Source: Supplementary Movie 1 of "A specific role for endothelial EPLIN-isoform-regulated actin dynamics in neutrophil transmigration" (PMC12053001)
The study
The authors test how two isoforms of the actin-binding protein EPLIN, EPLIN-α and EPLIN-β, act in the endothelial actin cytoskeleton while neutrophils cross an endothelial layer. They use cultured human umbilical vein endothelial cells (HUVEC) activated with the inflammatory cytokine TNF-α.

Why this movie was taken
To follow each isoform live in endothelial cells during leukocyte passage. Confluent HUVEC moderately express EPLIN-α-EGFP (upper row) or EPLIN-β-EGFP (lower row). Green reports the tagged endothelial protein. The added leukocytes (human neutrophils in the paper) are not described as fluorescently labelled and are followed by phase contrast. Columns: EGFP, phase contrast, merged. Spinning disc live imaging, 40x oil objective, 37 °C; the related experiments are described as static (no flow). A title card comes first. Clocks are in mm:ss and differ between rows, reading 14:20 (upper) and 18:40 (lower) at the end. White arrowheads are added by the authors. Frame interval and scale are not given.

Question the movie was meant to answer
Where is each EPLIN isoform in the endothelial cells as leukocytes interact with the layer, and how does its distribution change over time?

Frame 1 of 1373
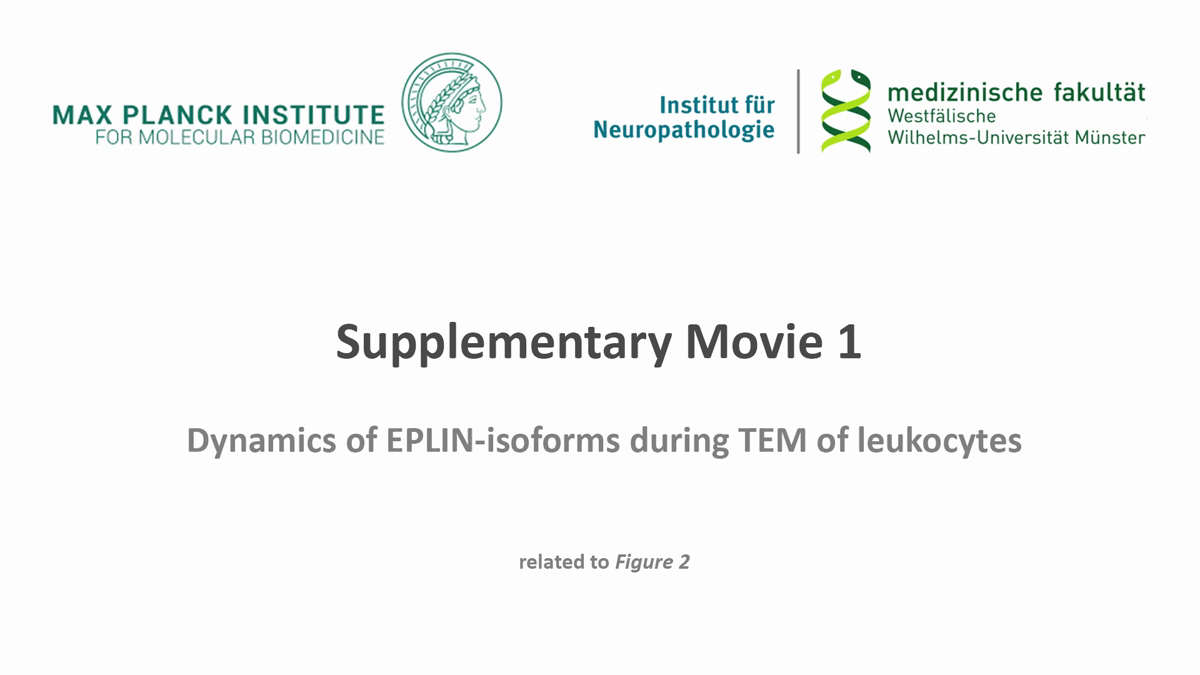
The system is a confluent layer of HUVEC, a cultured stand-in for the inner lining of a vessel, meeting human neutrophils. TNF-α has activated the endothelial cells. In other work, this raises E-selectin and ICAM-1, which neutrophils use to adhere, crawl and find an exit, most often between cells where VE-cadherin junctions can part locally. The endothelium takes part actively: contractile actin around the passing leukocyte confines the pore (PMC4737874), and Arp2/3-driven lamellipodia restore cell contact afterwards.

EPLIN sits at the centre of this balance because it bundles and stabilises actin filaments, restrains Arp2/3 branching and links to the cadherin complex through α-catenin. EPLIN-β carries an N-terminal extension that the shorter EPLIN-α lacks. Earlier endothelial work found both isoforms at junctions and stress fibres. It also placed α beside the branched actin of lamellipodia, where it limits protrusion, whereas β mainly stabilised stress fibres and was mostly absent from protrusions (PMC8301816). The movie therefore asks whether the two isoforms go to different actin structures as leukocytes cross. EGFP will report where each tagged protein accumulates, not actin itself or protein activity.

No cells are visible yet: this frame is a title card announcing EPLIN-isoform dynamics during transendothelial migration (TEM), so the starting state of the layer, junctions and neutrophils remains unknown.

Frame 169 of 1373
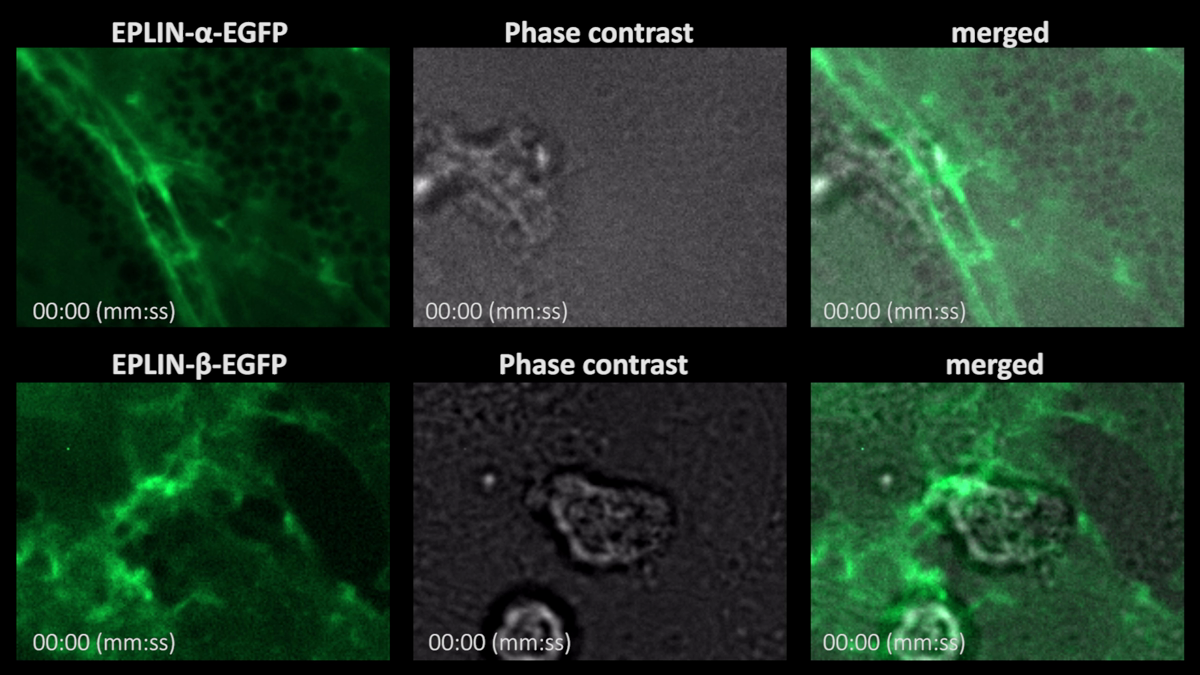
At time zero, leukocytes are already engaged with the endothelium, and the two isoforms mark differently organised structures. EPLIN-α lines long, parallel, occasionally bridged bundles, probably tension-bearing actin running along a cell–cell border. EPLIN-β instead forms short, ragged patches and branching strands around a border. Their outline resembles junction-associated lamellipodia, but earlier work found EPLIN-β mostly absent from such protrusions (PMC8301816), so short junctional bundles are at least as likely. The round spaces lacking EPLIN-α in the cytoplasm are probably vesicles or vacuoles rather than leukocyte pores, since no leukocytes match most of them.

In the α layer, an irregular, spread leukocyte reaches the bundles. In the β layer, one spread, low-contrast leukocyte overlaps the EPLIN-β-rich border, and a small EPLIN-poor spot already lies beneath it, which may be the first breach or an older thin place. A second leukocyte is round and bright-edged, as expected for a cell still sitting on top. Spreading fits crawling or early passage, but phase contrast alone does not place either spread cell above or below the endothelium. EPLIN enrichment beside them may predate contact, so recruitment is not yet shown.

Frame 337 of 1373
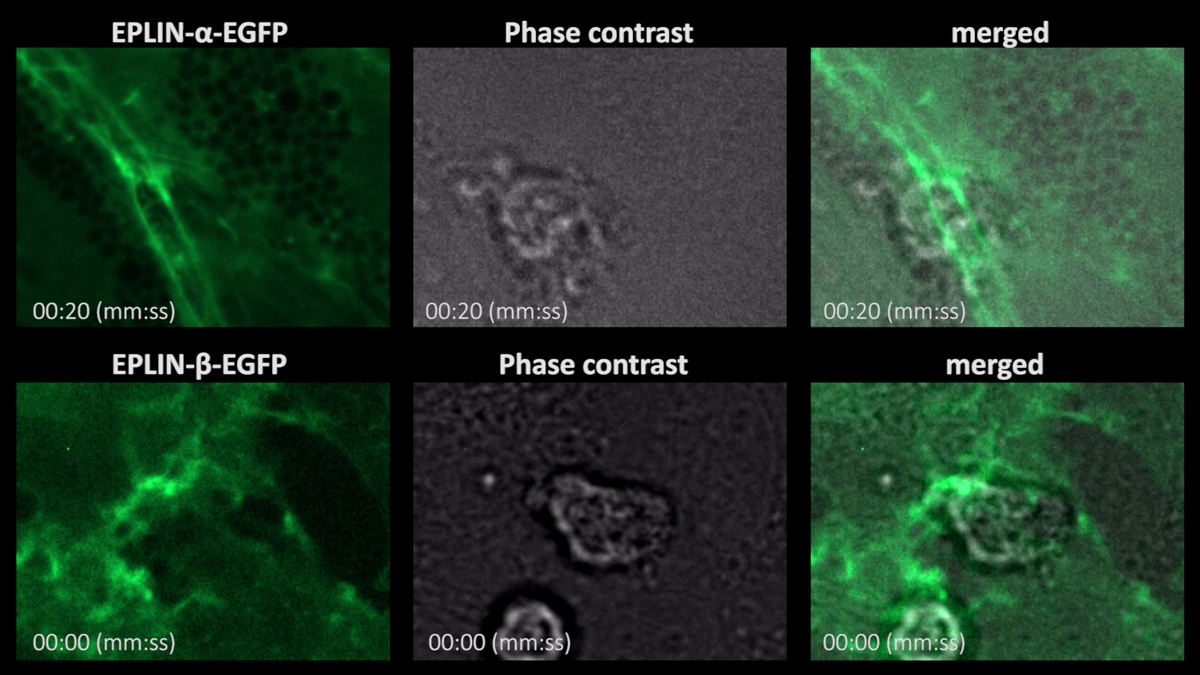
In the α layer, the leukocyte crawls onto the endothelial border within 20 s, and the EPLIN-α bundles there shift but stay continuous. The leukocyte body, previously reaching in from one side, now straddles the paired bundles and extends along them, with small rounded protrusions trailing behind it. Such quick repositioning is typical of neutrophil amoeboid motility. Its bright, thick-looking rear is no longer visible and its contrast is low throughout, which would fit flattening or early passage beneath the endothelium, but a focus change could look similar.

The two bundles now enclose a narrow lens-shaped space under the leukocyte, and the cross-bridge at its far end has become less distinct. The leukocyte may be pushing on these actin cables, or the endothelium may be remodelling them. A similar space existed before, so this is not evidence of a new pore, and EPLIN-α forms no ring around the leukocyte.

The β layer is still at time zero, so its unchanged appearance says nothing about EPLIN-β stability.

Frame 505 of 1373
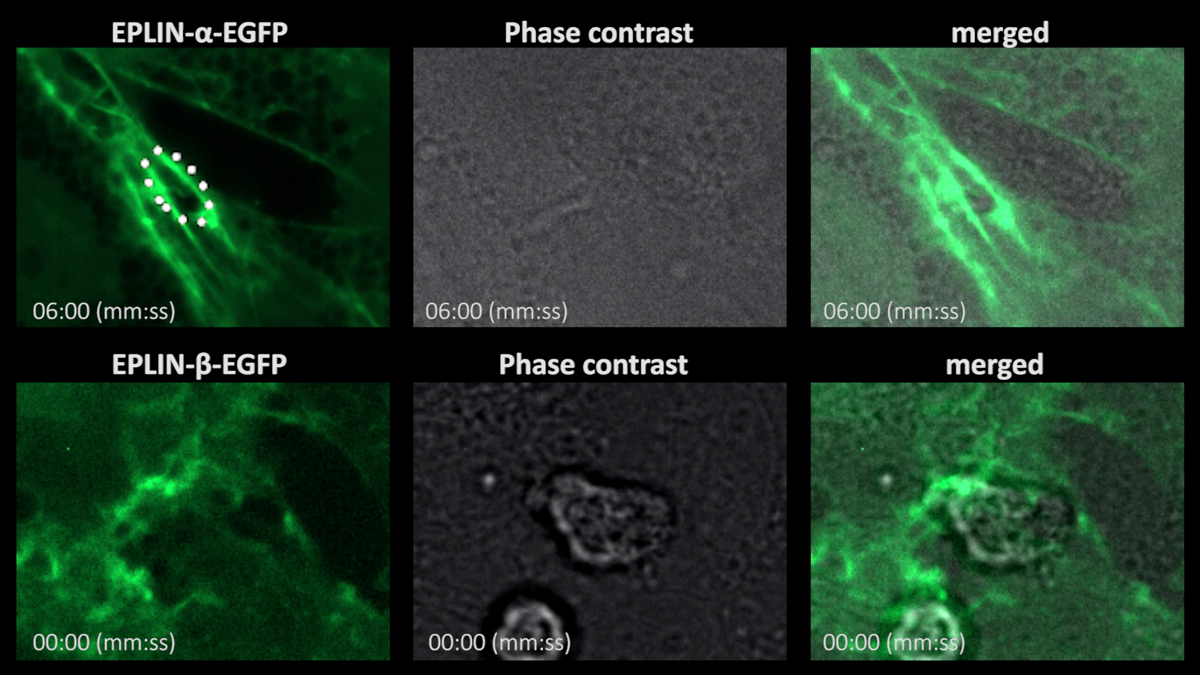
In the α layer, a leukocyte opens a pore at the endothelial border, and the endothelium then narrows it while gathering EPLIN-α around the rim. Opening is fast: at 00:40 the leukocyte lies across intact bundles, and by 01:00 they have parted around an oval gap holding a compact leukocyte. Closure is slower. The gap keeps its size until about 03:20, falls to roughly half by 04:40 and to under a third by 06:00, as the leukocyte fades from phase contrast. In other work, neutrophil passage takes about two minutes and the pore closes with the departing cell inside an actin ring (PMC4737874), so this passage is slow but similar in form.

EPLIN-α borders the pore early but becomes thickest during narrowing. Signal over the whole site also rises, from about 1.5 to 2.3 times the general level between 02:00 and 06:00, so EPLIN-α accumulates there. This fits EPLIN-α stabilising actin that confines and perhaps tightens the opening, but inward crowding of bundles contributes and contraction is not measured.

The leukocyte probably spreads beneath the endothelium while part of it is still in the pore. A thin process runs from the pore to an EPLIN-poor area farther along the border until about 02:20, then an EPLIN-poor oval opens on one side and expands as the pore shrinks. Such growth within minutes, with a grainy texture in phase contrast, argues against an endothelial nucleus. The β layer remains at time zero.

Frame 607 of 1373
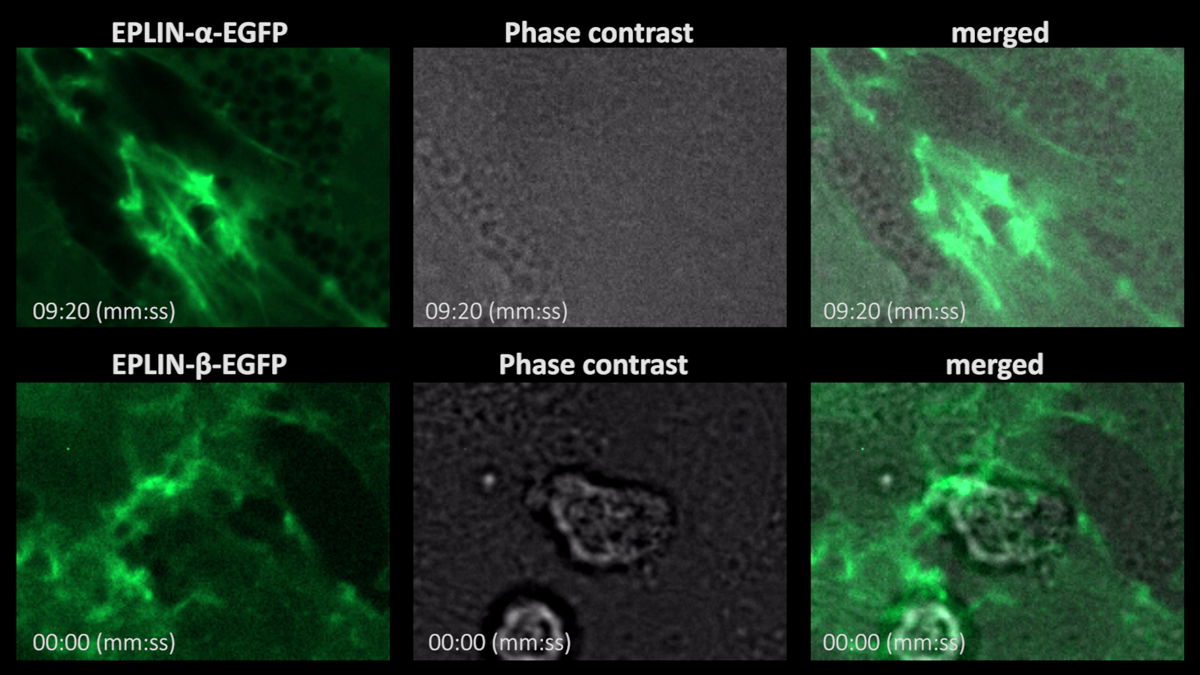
The endothelium probably finishes covering the passage site and rebuilds its EPLIN-α actin into a compact network. The pore shrinks to its smallest by 06:20–07:00, and the signal inside it, near zero during passage, rises to about that of ordinary cytoplasm by 07:20. The small dim space that then enlarges and remains at 09:20 keeps cytoplasm-like signal, so it is more likely a window between bundles than a persisting hole, although glare from the bright rim could also fill a narrow opening. From about 08:00 the long cables give way to short struts joined by thick knots, and the continuous border bundle beyond them thins and breaks up. This would fit local actomyosin contraction drawing filaments together, though unloading or tearing of cables could look similar.

The leukocyte probably now crawls away beneath the layer. The neighbouring EPLIN-poor patch, several times larger than the pore, refills at its far end and shifts along the border from about 08:00, while from 08:40 a second patch grows on the other side of the border as the first shrinks. A nucleus would not move across a border in this way. In the authors' companion Arp2/3 movie, a similar reporter-poor, grainy patch travels through the layer after leukocyte passage. The β layer remains at time zero.

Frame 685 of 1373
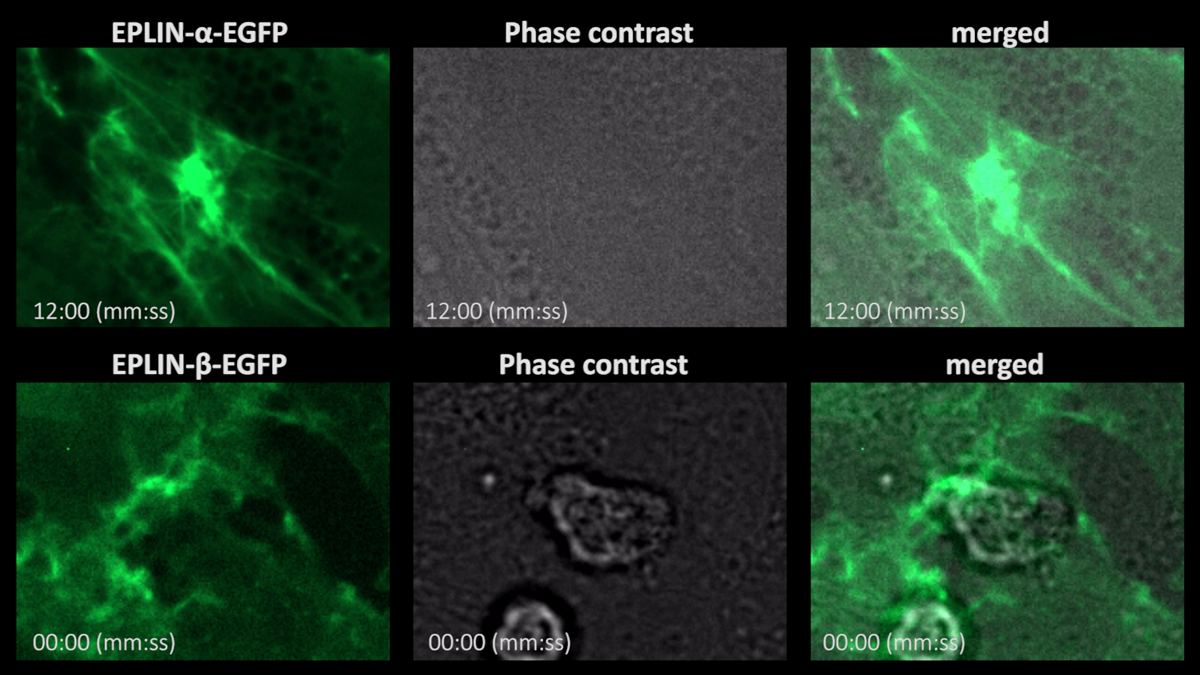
The endothelium fills the last dim window at the passage site and gathers its EPLIN-α into one dense focus with thin bundles radiating from it. The window, already at cytoplasmic signal level, breaks up unevenly beside the focus around 11:00–11:20, leaving only a trace by 12:00. Meanwhile, the separate knots along one side of the network disperse into a fine mesh between 10:00 and 10:40. The focus brightens while the signal over the whole site, relative to the general level, falls slightly, so EPLIN-α is redistributed rather than increased everywhere.

This star shape is typical of actomyosin drawing filaments inward, probably with EPLIN-α crosslinking and stabilising them. A strand beside the window is kinked and hooked from about 10:00 to 11:20, suggesting slack; by 11:40 a straighter bundle runs into the focus, as if tension has been restored. Myosin and force are not seen.

The leukocyte probably leaves the region beneath the layer. The first EPLIN-poor patch refills by about 10:00, with fine fibres crossing its place, and the second moves outward along the opposite side and is nearly gone by 12:00. Phase contrast shows no clear cell body, but a patch that travels and then exits fits a migrating leukocyte better than a focus shift. The β layer remains at time zero.

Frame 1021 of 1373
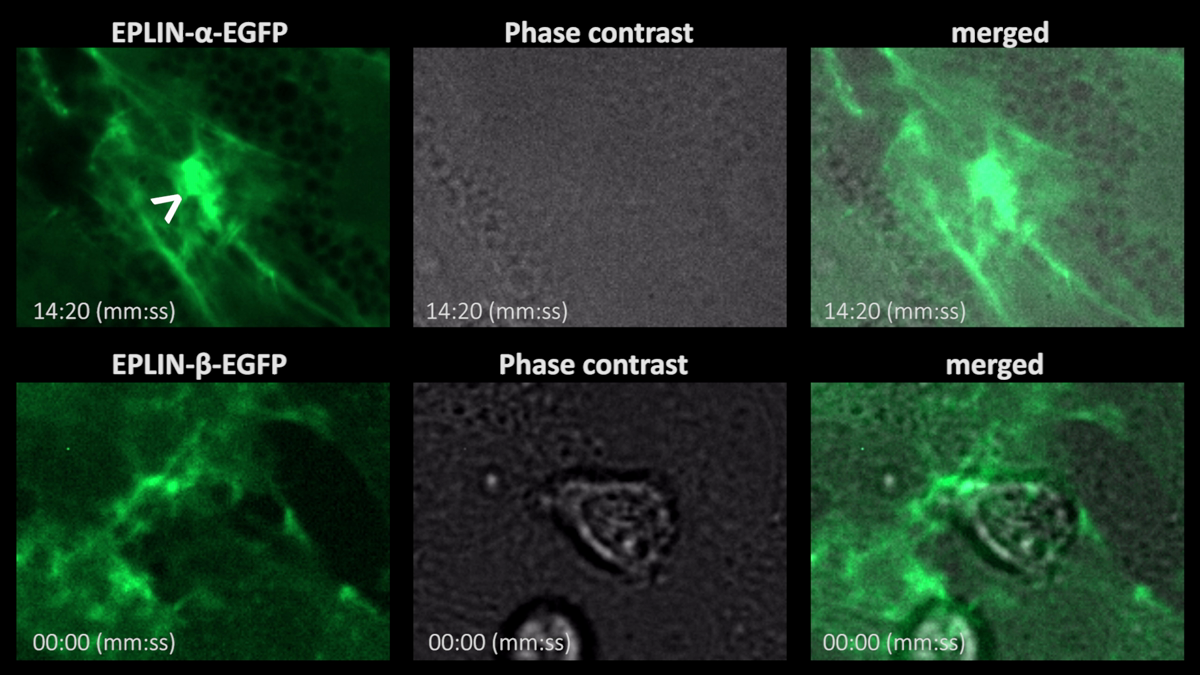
In the α layer, the endothelium loosens its dense EPLIN-α focus but keeps it at the former passage site. From 12:20 the star separates into bright knots with small spaces between them, and by 14:00 it is a knot cluster with fine strands, beside a long continuous bundle present again since 12:20. The change is gradual over six successive images, so local remodelling is likely, although a slow focal drift could contribute. This fits a junction relaxing towards its bundled state after closure, while some reinforcement stays. A second bright EPLIN-α patch grows farther along the border from 12:20, with a thin loop beside it by 13:00, so remodelling is not confined to the crossed site. Another leukocyte enters at the edge of the field from 13:20 and is still there at 14:00.

The image labelled 14:20 repeats the one labelled 11:40, in both EPLIN-α and phase contrast. The restored star and the missing leukocyte are therefore not biological changes, and the authors' arrowhead marks the focus as it was at 11:40.

The β sequence has now started moving, although its clock still reads 00:00. Its spread leukocyte narrows and tapers toward the EPLIN-β-rich border, probably contracting as it crawls or squeezes there. A small EPLIN-β spike beside it becomes more distinct and the EPLIN-poor spot beneath it barely grows, while the main border patches hardly change, so there is no clear recruitment yet.

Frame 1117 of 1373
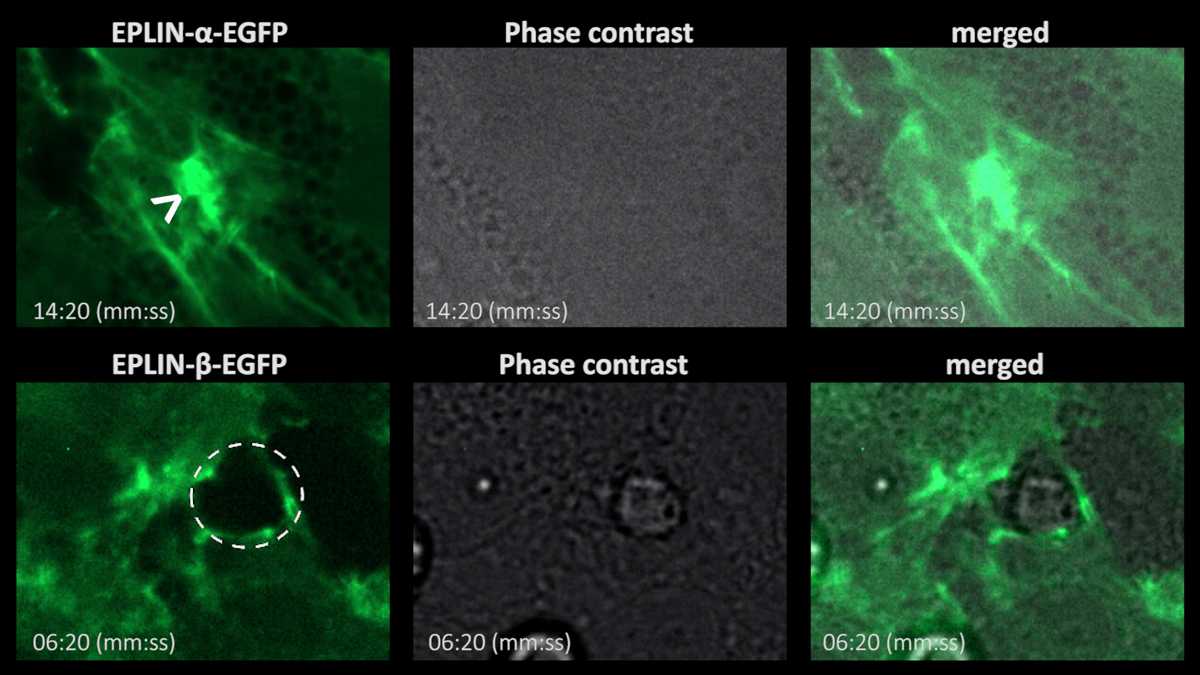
In the β layer, the endothelium opens a pore around the leukocyte and lines it with a thin, uneven EPLIN-β rim. The EPLIN-poor spot beneath the cell roughly triples in area within the first minute and becomes sharply bounded, while the leukocyte rounds up over it by 00:40; the earlier spike beside it has become a bright part of the rim. EPLIN-β therefore now borders the passage site, although displaced border material could contribute as well as new recruitment.

Most of the leukocyte probably still sits above the layer for several minutes. Between 03:20 and 04:40 it respreads with several protrusions, and its outline overlaps the EPLIN-β rim without displacing it. By 05:20 it is compact again, and an outlined EPLIN-poor oval beside the pore may be part of its body spreading beneath the endothelium. By 06:20 the leukocyte is fainter, and the pore has widened by about half and become more angular, edged by separate EPLIN-β segments, so the cell no longer fills it. This fits passage downward while the rim yields, but focus also affects contrast. Closure has not begun. The α row is held on its repeated 11:40 image.

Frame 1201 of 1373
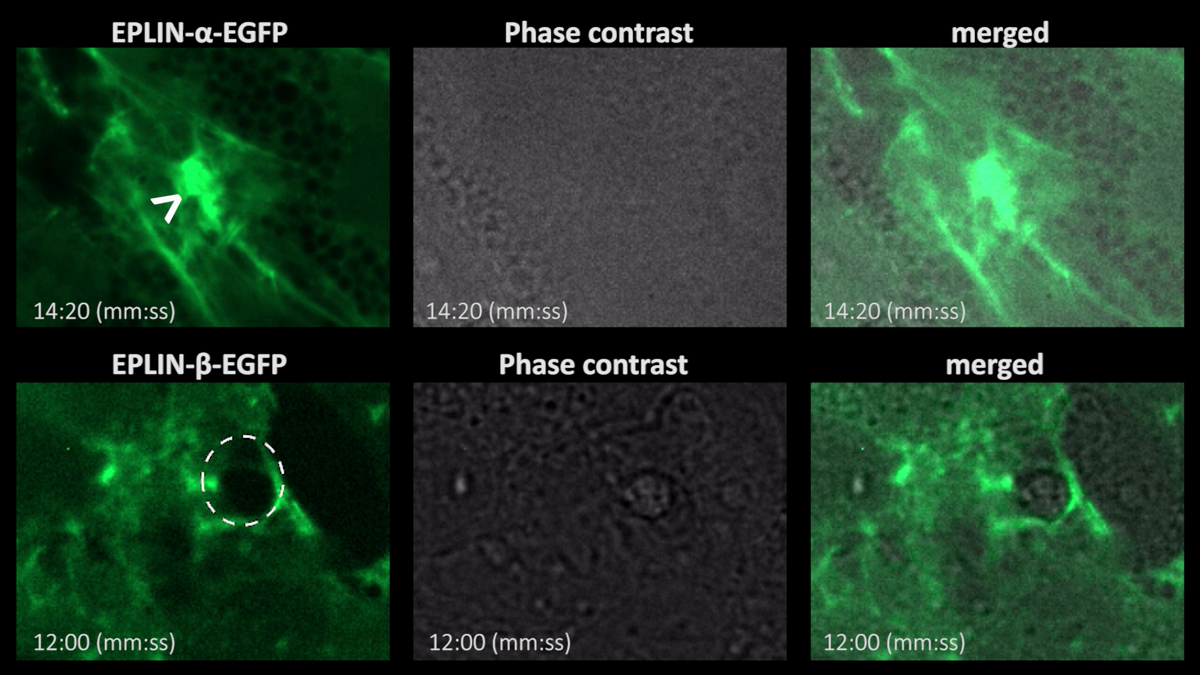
In the β layer, the endothelium slowly narrows the pore around a leukocyte that is still in it. The opening is widest at about 06:20–07:00 and has lost roughly half its area by 12:00, around a smaller, rounder leukocyte profile. A smooth EPLIN-β arc lines the side of the opening nearest the leukocyte from about 06:40. This fits the cell body gradually leaving the pore as the rim follows it inward, though a focus shift could also shrink the profile.

Closure is uneven. The part of the pore that the leukocyte no longer fills narrows first, and faint signal spreads into it by 12:00, which may be a thin advancing lamella. A bright EPLIN-β knob also advances from the side facing the EPLIN-rich border. On the opposite side, EPLIN-β thickens into a straight bundle extending past the pore, perhaps a cable under tension, which would suit the stress-fibre role reported for this isoform (PMC8301816). Meanwhile, the dense border patch loosens into a mesh of smaller spots, so EPLIN-β is reorganising beyond the rim. The centre of the pore still lacks EPLIN-β, and no compact focus has formed. The α row remains held.

